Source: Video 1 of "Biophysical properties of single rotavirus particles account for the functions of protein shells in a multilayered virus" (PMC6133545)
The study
The authors purify simian rotavirus (strain SA11-C4111) as triple-, double- and single-layered particles, adsorb them on graphite in liquid, and probe each type mechanically with an AFM tip. The complete triple-layered particle has an inner VP2 shell, a middle VP6 shell and an outer VP7 shell carrying protein spikes (VP4, cleaved to VP5*/VP8*).

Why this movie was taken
It is a mechanical fatigue test of one triple-layered particle in calcium-containing TNC buffer, without EDTA. Each AFM scan both images the particle and loads it repeatedly, at 100-200 pN per pixel, well below the breaking force. There are 32 scans in about 82 min (roughly 2.6 min each); 1 pixel = 1.4-2.3 nm. Left: AFM topography, coloured by height (brighter appears higher), no fluorescent marker. White arrows mark the line of the height profile. Right: profile along that line, height in nm; black is the current scan, and grey lines appear to be earlier scans. No clock or scale bar is printed.

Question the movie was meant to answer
Does the surface or height of a triple-layered particle change under repeated low-force loading, and if so, where and when?

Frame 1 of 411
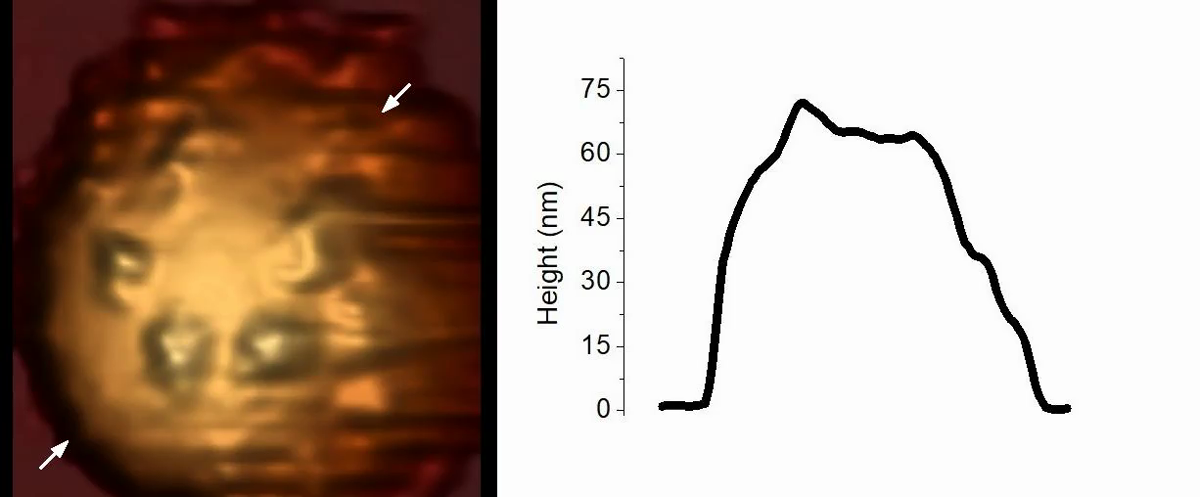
The system is a single rotavirus particle, a carrier for double-stranded RNA built from three nested protein shells. VP2 encloses the genome, VP6 trimers coat VP2, and VP7 trimers form the outer shell and clamp the VP4 spikes in place. From other work, cleaved spikes serve attachment and membrane penetration, and calcium holds the VP7 trimers together. Calcium loss during entry strips VP7 and VP4, releasing a double-layered particle that transcribes its RNA. The outer shell must therefore be sturdy outside the cell yet removable inside it. Here calcium is kept, so the test is whether gentle, repeated force alone can wear that shell down.

At the start the particle looks whole and upright, with a broad top about 64-65 nm above the graphite and a local peak near 72 nm. Four or five knobs stand around a smoother central patch and are probably VP4 spikes; a double-layered particle filmed in the same study has none. Each vertex should carry five spikes close around it (60 per particle, PMC4038622), but these knobs sit roughly a third of the particle's apparent width apart. The ring is therefore probably not one vertex's set, and each knob may be a spike or a group. They support an outer layer still in place, since height alone, below the nominal diameter, cannot show this; adsorption or tip load may flatten the particle. The streaked flank probably reflects mobile spikes or poor tip tracking, so shoulders there are not evidence of damage. This single scan is the baseline; no grey traces precede it.

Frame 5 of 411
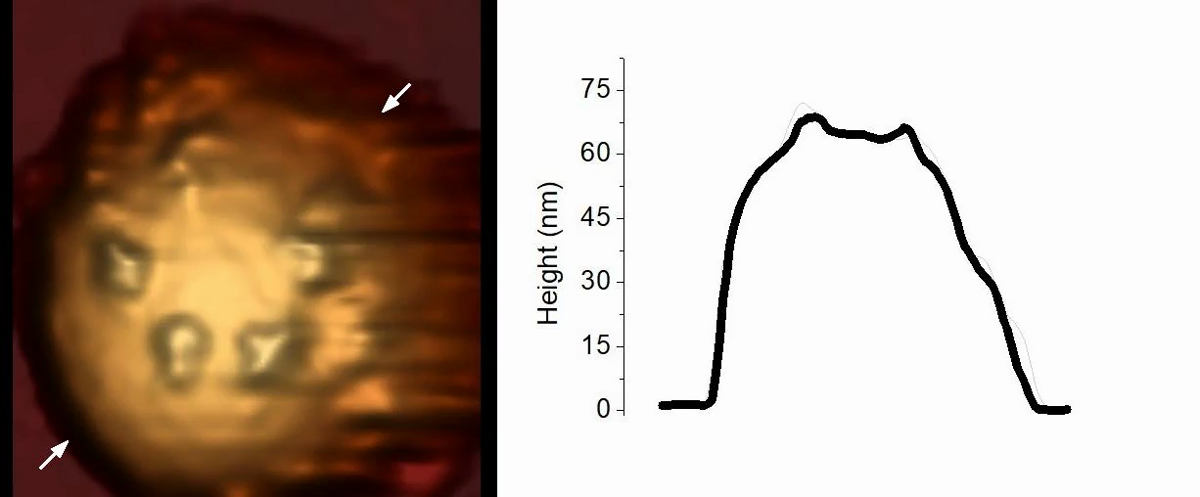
The outer shell holds through what appears to be the second scan, since one grey trace now lies behind the current profile. The plateau between the knobs stays at about 64-65 nm, so the VP7 layer and the shells beneath it have not measurably sunk or thinned under this load.

The presumed VP4 spikes keep their places around the central patch, but their tops look different. One is now more elongated, almost two-lobed, and the left profile peak falls from about 72 to 69 nm while the right one rises from about 64 to 66 nm. Changes in opposite directions argue against uniform compression. Spikes bending under the tip probably explain them, though a slight shift of the scan line across a narrow knob would do the same.

The far flank has lost its shoulders near 35 and 20 nm, and the ragged skirt has retreated along one side. This fits the tip sweeping away loose material or tracking the flank better, not shell loss.

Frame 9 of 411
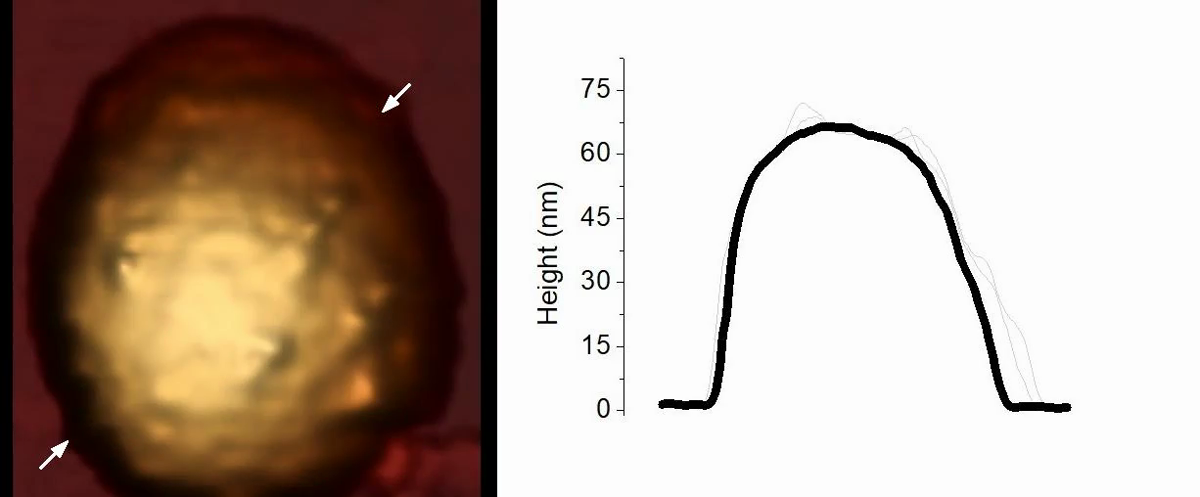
The particle has lost most of its raised knobs while the body beneath them stays up, so the change lies in the spikes rather than in the shell. The lower-left knob has gone, and the left and lower-right ones persist only as small points beside shallow notches. Both profile peaks (69 and 66 nm) have merged into a smooth dome of about 66-67 nm. The centre has risen 1-2 nm, whereas losing VP7 there should lower it by a few nanometres, so VP7 probably remains.

The tip has probably pushed over, bent or broken VP4 spikes, which project from the capsid and meet the load first. A changed or blunter tip could also hide them, since the streaks vanished and the whole outline sharpened at the same time. The streaks may instead belong to the spikes: in the same study another triple-layered particle, loaded at about half this force, keeps both knobs and streaks on the same flank for some 15 scans. The next scans should help separate these. The tidy, narrower far flank supports the earlier view that the skirt was loose material or poor tracking, not capsid.

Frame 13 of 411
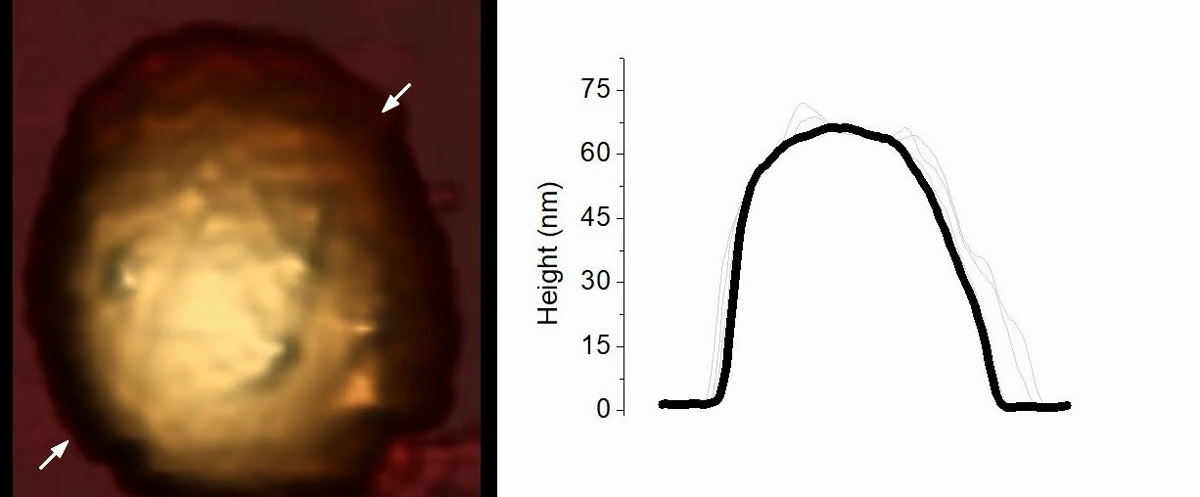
The capsid keeps its full height through another scan, so the shells under the centre are still bearing the load: the dome stays near 66 nm along the profile line. The tall knobs have not recovered, which makes brief bending of the spikes less likely and points to lasting collapse or loss. The left and lower-right points stay in place beside their notches, and the upper-right one looks crisper. Such fine detail weakens the idea that a blunted tip hid the spikes; these points may be spike remnants or bases still held by VP7.

The lower-right notch has lengthened into a crescent along the edge of the high central area. Outer-layer protein may be loosening beside a damaged spike, but the profile line misses this spot, so its depth is unknown, and the tip dropping off a ledge could look similar. Both flanks have moved slightly inward, most clearly on the far upper slope. That could be erosion at the particle's sides or a slightly different cut across it, and is not yet evidence of VP7 loss.

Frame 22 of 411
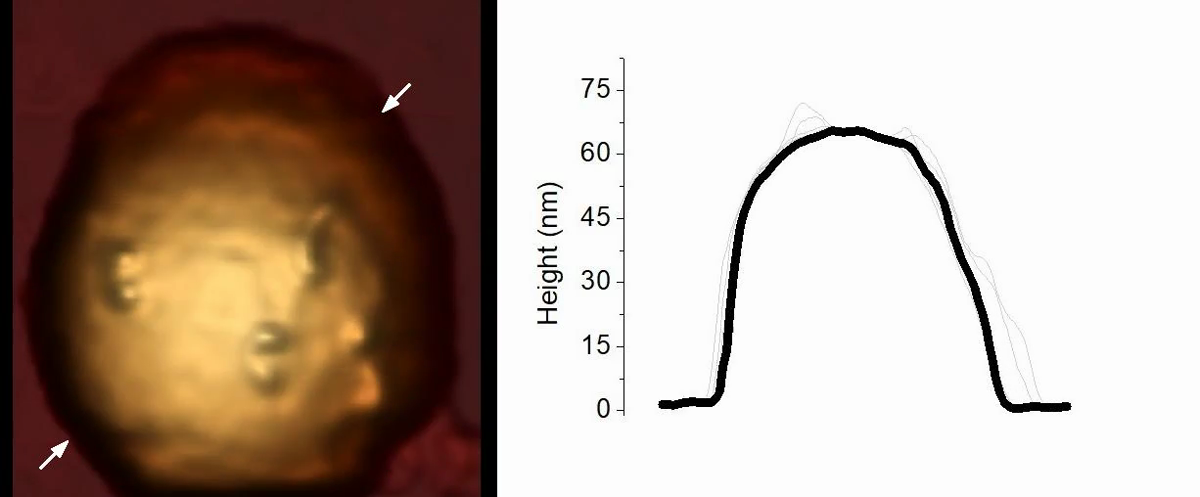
The outer surface keeps rearranging around the presumed spike sites while the capsid beneath still carries the load. Over two further scans the dome stays at about 65-66 nm, a drop of no more than 1 nm and too little for VP7 to have gone along this line.

The crescent first lengthened into a ledge along the lower edge of the high area, and a small pit opened near the left site. By the current scan the ledge is gone and the pit has largely faded, so my suggestion of VP7 loosening there is weakened. Mobile protein, perhaps collapsed VP4, probably shifted under the tip.

The left and lower-right sites now each show two points beside notches, and the upper-right notch has deepened in appearance. The paired points could be spike remnants, but both are doubled in the same direction, so a doubled tip may contribute. The far upper slope has moved back outward, which argues against steady erosion of that side.

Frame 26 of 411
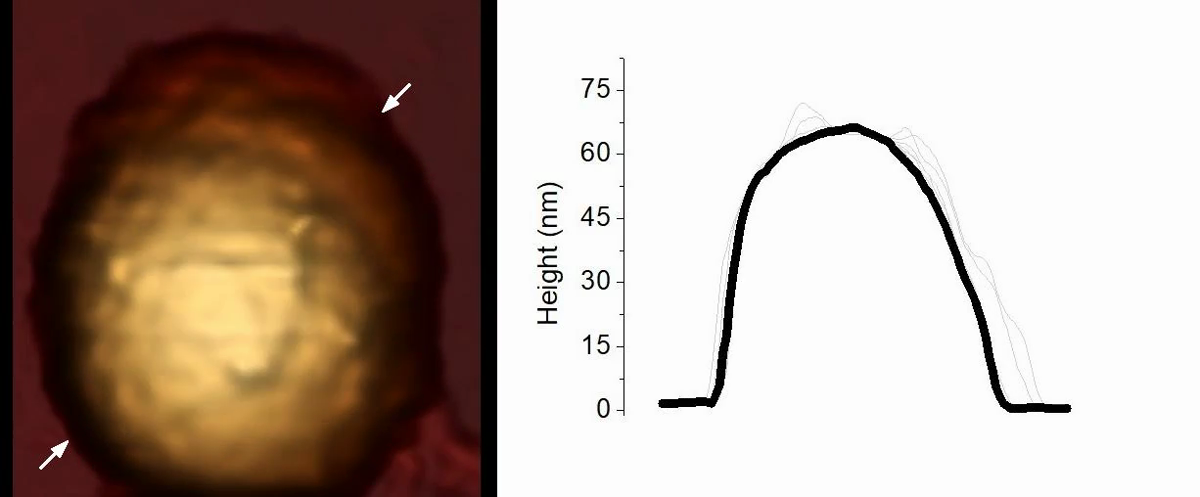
The outer surface is now changing more widely than at the spike sites, while the centre of the capsid still carries the load. In a single scan the high area has shrunk to a smaller patch with a sharp upper edge and a notched lower end, surrounded by lower, bumpier surface. The profile peak stays near 66 nm, but the far shoulder falls from about 62 to 57 nm.

This pattern would fit VP7, with any collapsed VP4 on it, starting to come away around an intact central patch, so the VP7 loosening I had played down deserves reconsideration. It remains a guess: the far slope has moved in and out before, and on a slope a small sideways shift looks like a height loss.

The paired points at the left and lower-right sites vanished together, as did the flap-like relief on the right flank. Spike remnants may have been swept off, but simultaneous loss also fits a doubled tip becoming clean. A lower patch persisting in later scans would favour real shell loss.

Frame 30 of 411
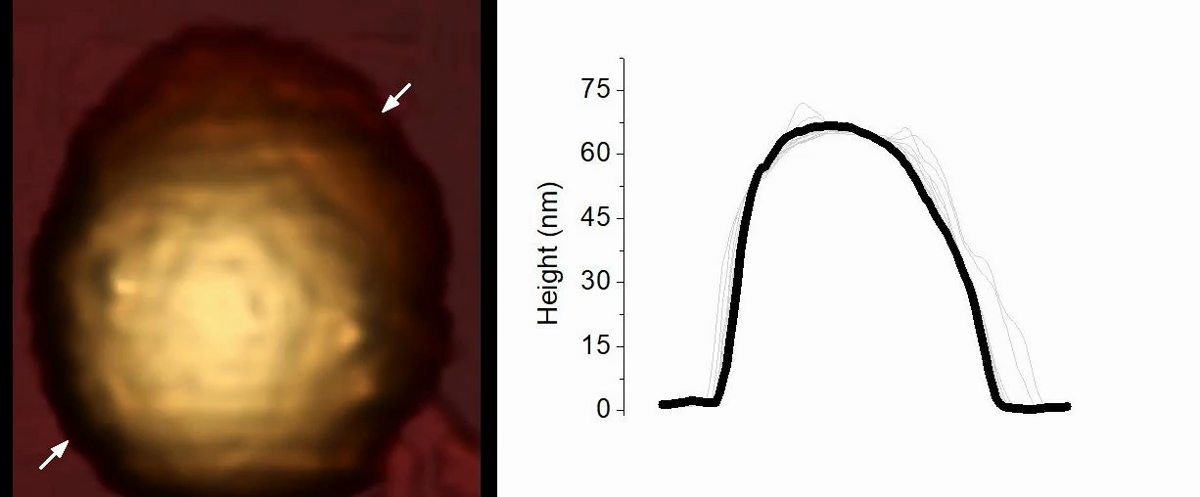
The capsid is still bearing the load, and its top has become rounder and more even, so the shell loss I considered in the last note now looks less likely. The sharp-edged patch and its notch did not persist. A broader dome has replaced them, peaking near 66-67 nm, and the near shoulder has risen by about 2 nm. Lost VP7 would not be expected to return, so loose surface protein shifting under the tip, or unstable tip contact, explains the earlier edge better. The far upper slope stays low, however, so a local change there remains possible.

Small pits and ridges now form a roughly polygonal pattern around the centre. They may be the capsid lattice showing through once collapsed VP4 was swept aside, though I cannot tell whether VP7 or VP6 forms it. A point remains at the left site, consistent with an anchored spike remnant, but nothing stands at the lower-right knob's site, and the upper-right one is no longer distinct. The bright point that still stands out lies well outside the old ring, on the right flank where a flap-like relief was seen in earlier scans; it may be another spike, lower on the particle, or displaced protein.

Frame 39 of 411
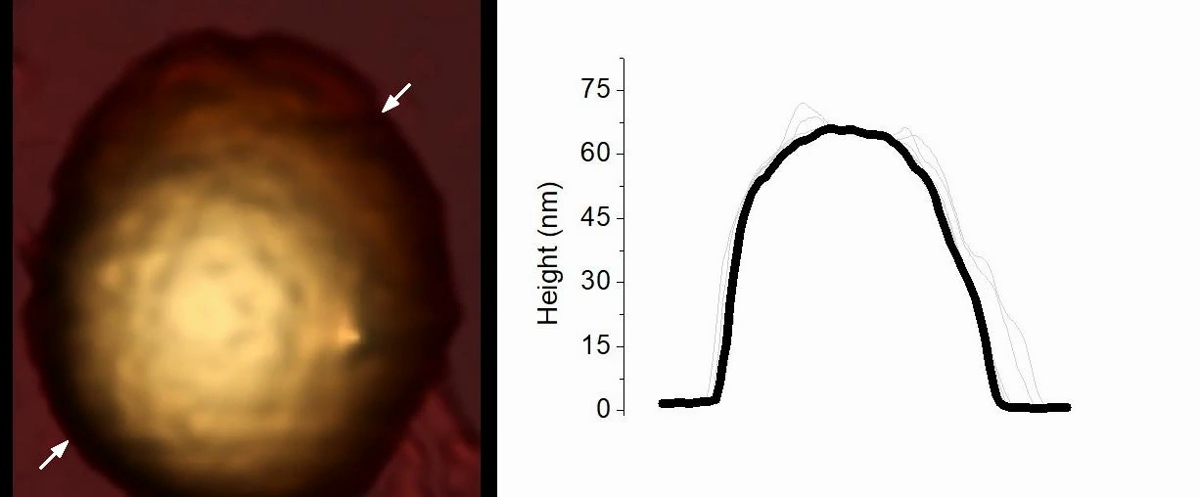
The capsid withstands two further scans with its top still at about 66 nm, so repeated gentle loading has not yet removed a measurable layer along this line. The far upper slope, which I had left open as a possible local change, has regained about 2-3 nm, while the near shoulder has dropped 2-3 nm. These opposite shifts suggest a slightly different cut across the particle, or loose surface protein moving, rather than VP7 loss.

The point on the right flank first broadened into a blunt block, then became a single sharp point in the same place. This fits flexible protein held at its base and pushed about by the tip, perhaps a VP4 spike lower on the particle than the original ring. The left site has faded to low bumps, so its remnant may be flattened or gone.

Pits again ring the centre, now more clearly, which makes a real protein lattice more likely. In other structural work VP7 and VP6 trimers share the same T=13 arrangement (PMC4038622), so the pattern alone cannot say which shell is exposed.

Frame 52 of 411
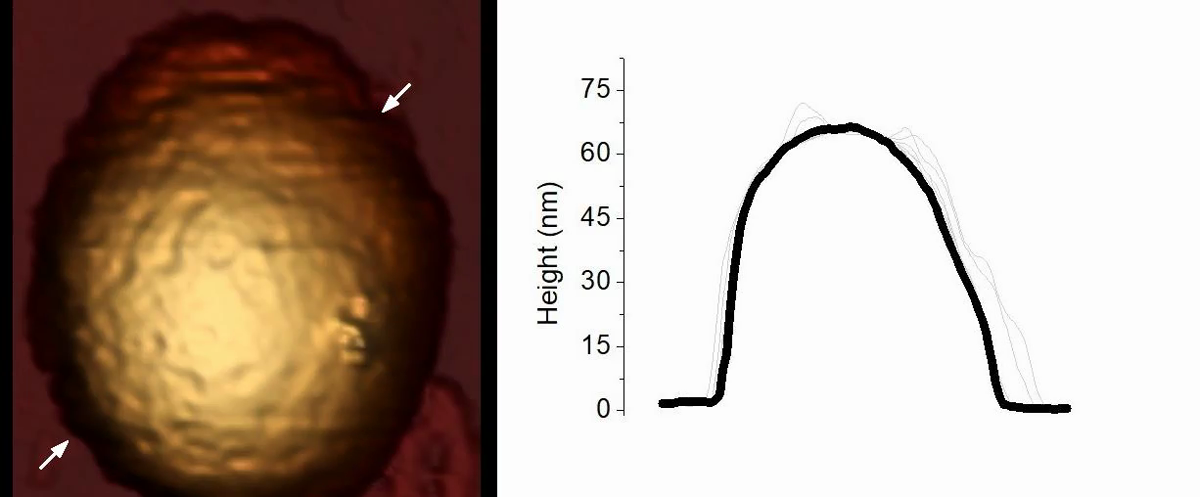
The capsid keeps carrying the load through three more scans, its top staying within 65-67 nm, so no layer has been lost along the crest. The far upper slope has dropped again, by only 1-2 nm, and stayed there in all three. That is less than a VP7 layer, and this slope has recovered before, so I would not call it shell loss.

The right-flank site is the most active spot. It changed from a blunt block to paired points, and now to a cluster of small points around notches. This looks like flexible protein, perhaps a VP4 spike, being pushed into new positions while still anchored, perhaps with neighbouring VP7 disturbed.

Fine bumps and grooves now cover most of the surface. They appeared everywhere in one scan, along with streaks on the upper flank, and the whole outline widened too, so finer sampling or sharper tip contact probably revealed existing protein texture rather than the whole shell roughening at once. They form no regular lattice that I can assign to VP7 or VP6.

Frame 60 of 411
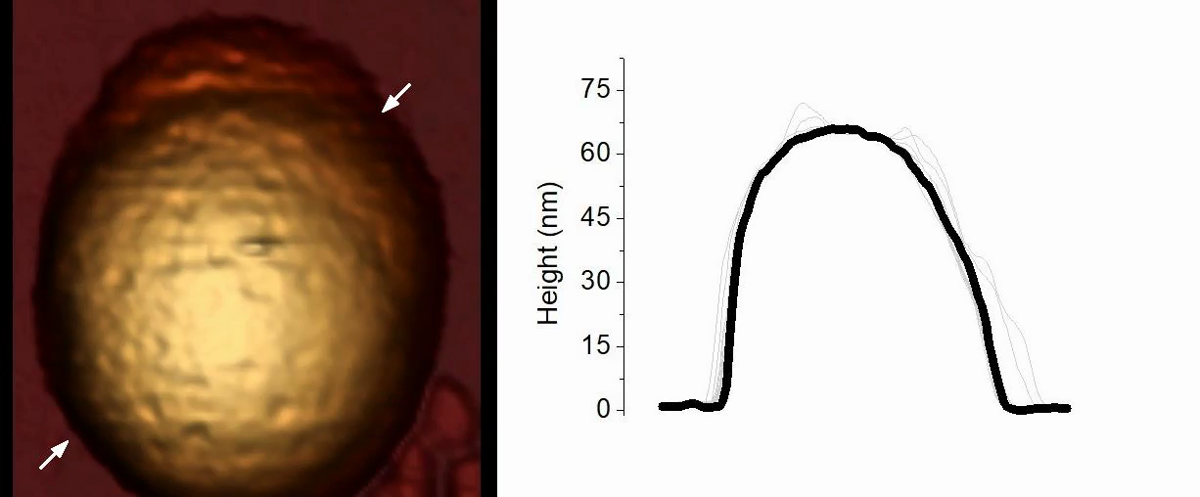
The remaining knobs disappear from the surface while the capsid beneath them stays at full height. In the first of two further scans the left site showed a sharp point in a small pit again, so my earlier suggestion that its spike remnant might be gone was premature. The right-flank cluster became a point beside a deep-looking notch. By the current scan both sites have smoothed over together. The tip probably swept away or flattened loosely held protein, perhaps VP4, though the simultaneous change could also mean that tip contact altered.

A new small pit with a raised spot has opened just off the centre, on the far side, drawn out along the scan direction. It may be protein catching on the tip rather than a hole in VP7, so it needs to persist before counting as damage.

The crest stays near 66 nm, and the far slope has regained several nanometres at mid-height. That recovery leaves no measurable shell loss along this line.

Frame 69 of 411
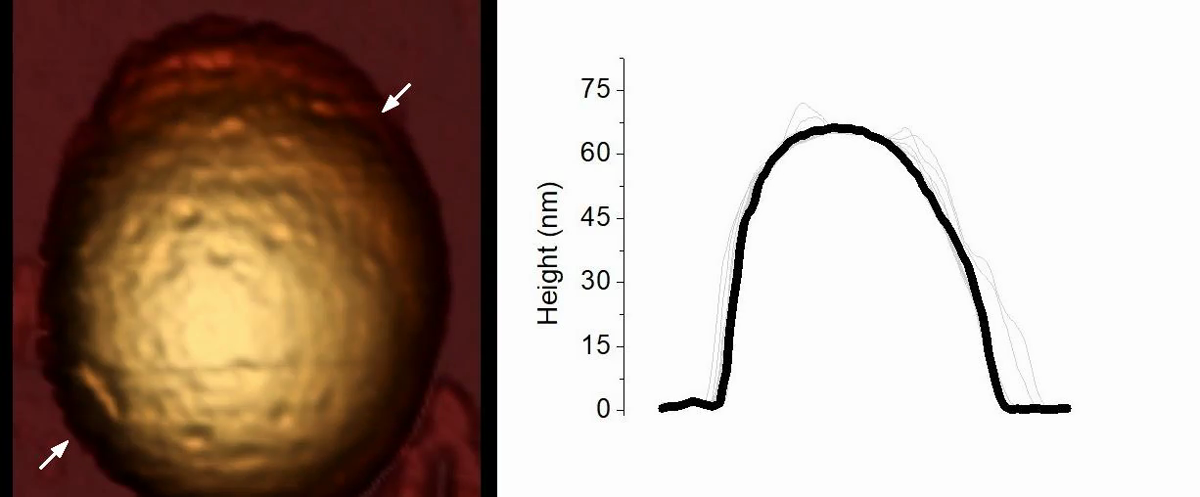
The outer surface is now being disturbed on the near flank, low on the side of the particle, while the capsid under the crest still stands at about 66 nm. In the second of two further scans, a long ridge beside a dark furrow appears on that flank. The profile passes close to its lower end and is a few nanometres lower on the near shoulder, with a small step near 45 nm. Outer-layer protein, perhaps VP7 or a displaced VP4 spike, is probably being lifted or pushed aside there. On a steep wall the tip meets the coat obliquely, but nothing here measures the direction of the force. A sharp line crosses the particle at the same level, so a sudden slip of the tip or particle could also produce it.

The adjoining edge has become ragged, and low material lies on the graphite beside it. This may be shed protein, or debris brought into view by drift.

The drawn-out off-centre pit has gone, but both scans show a short groove close to where it was, beside the crest on its far side. Shallow local damage to the coat there therefore remains possible.

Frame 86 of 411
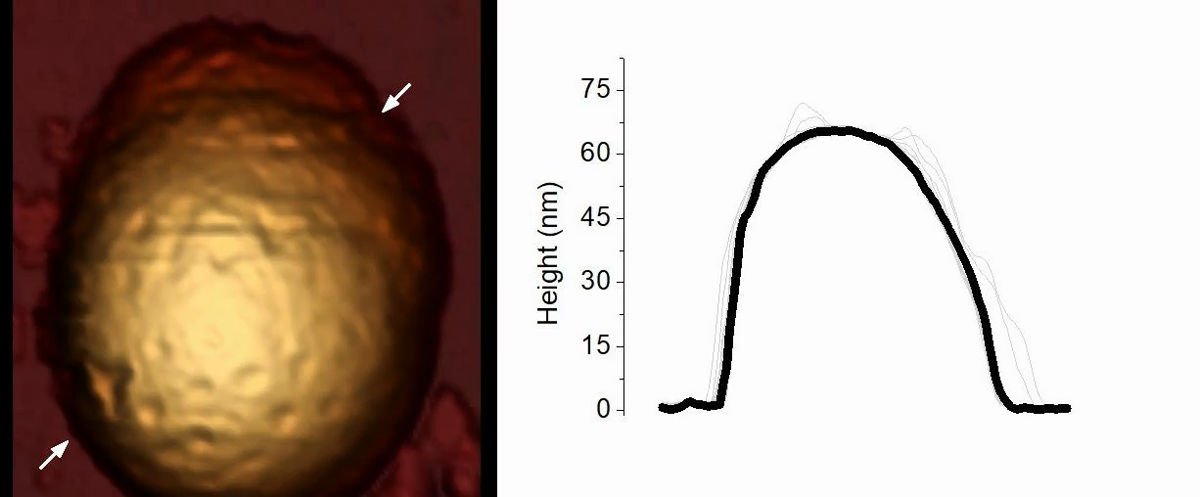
The outer shell now has its first clear, lasting local defect, low on the near flank, while the capsid still carries the load, with its crest near 65-66 nm. The ridge and furrow stay at the same site through four further scans. The narrow ridge becomes a wider, roughly triangular facet, bounded on its crest-ward side by a dark furrow. The line that crossed the particle at this level vanished at once while the defect remained, so the sudden slip I suggested now looks unlikely.

The profile, which clips the defect's lower end, keeps its step near 45 nm. Outer-layer protein, probably VP7 trimers, has been displaced or lost there, perhaps because broken contacts leave the neighbouring trimers less well held. A displaced VP4 spike lodged on the flank could look similar, and without a clear depth I cannot tell whether VP6 is exposed.

The short groove beside the crest, near the former pit, also keeps its place through these scans, as do a fainter groove on the other side and a small pit between them. Scan-line jumps twice cut across them and alter their sharpness, but their fixed positions suggest real, shallow relief. The far slope shows no lasting loss along the profile.

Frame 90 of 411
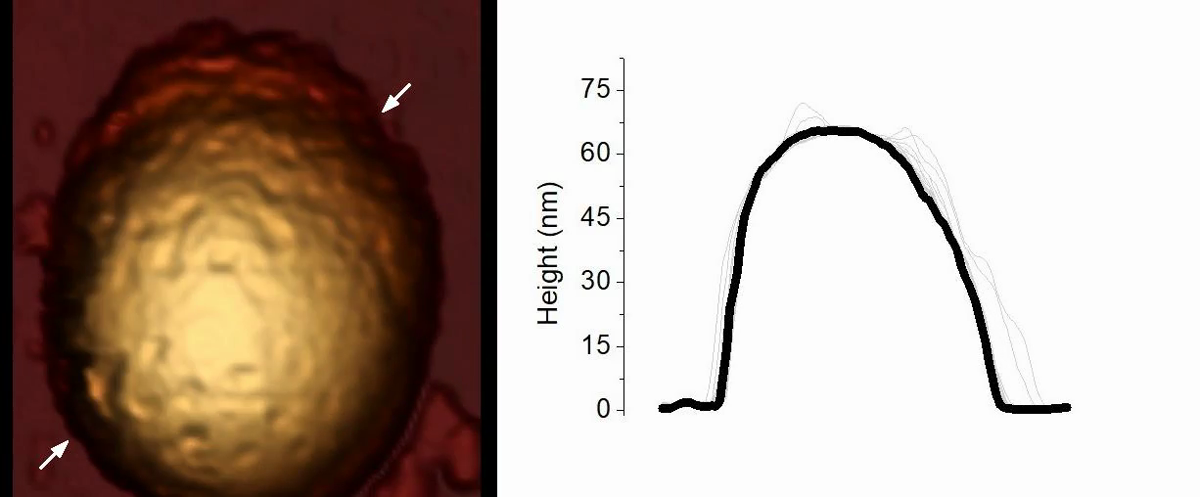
The capsid still stands at full height, its crest near 65-66 nm, while its sides become rougher in a single scan. Lumps and curved ridges now surround the crest on the far side, linking the two short grooves in an arch; the outline there is scalloped, and the far slope carries small steps, with a dip of 2-3 nm near 50 nm. Outer-layer protein, VP7 or displaced VP4, may be loosening on the steeper sides. However, a similar texture appeared suddenly once before, so a change in tip contact could also explain such a widespread change.

The near-flank defect persists as a facet bounded by its dark furrow, only slightly shorter than before, and the flank just above it looks darker and more ragged. Displaced protein is therefore still lodged there, and some beside it has probably been swept off or pushed flat. The step near 45 nm has gone, so I leaned too heavily on it as a mark of the defect; the profile only grazes that site, and VP6 exposure remains unproven.

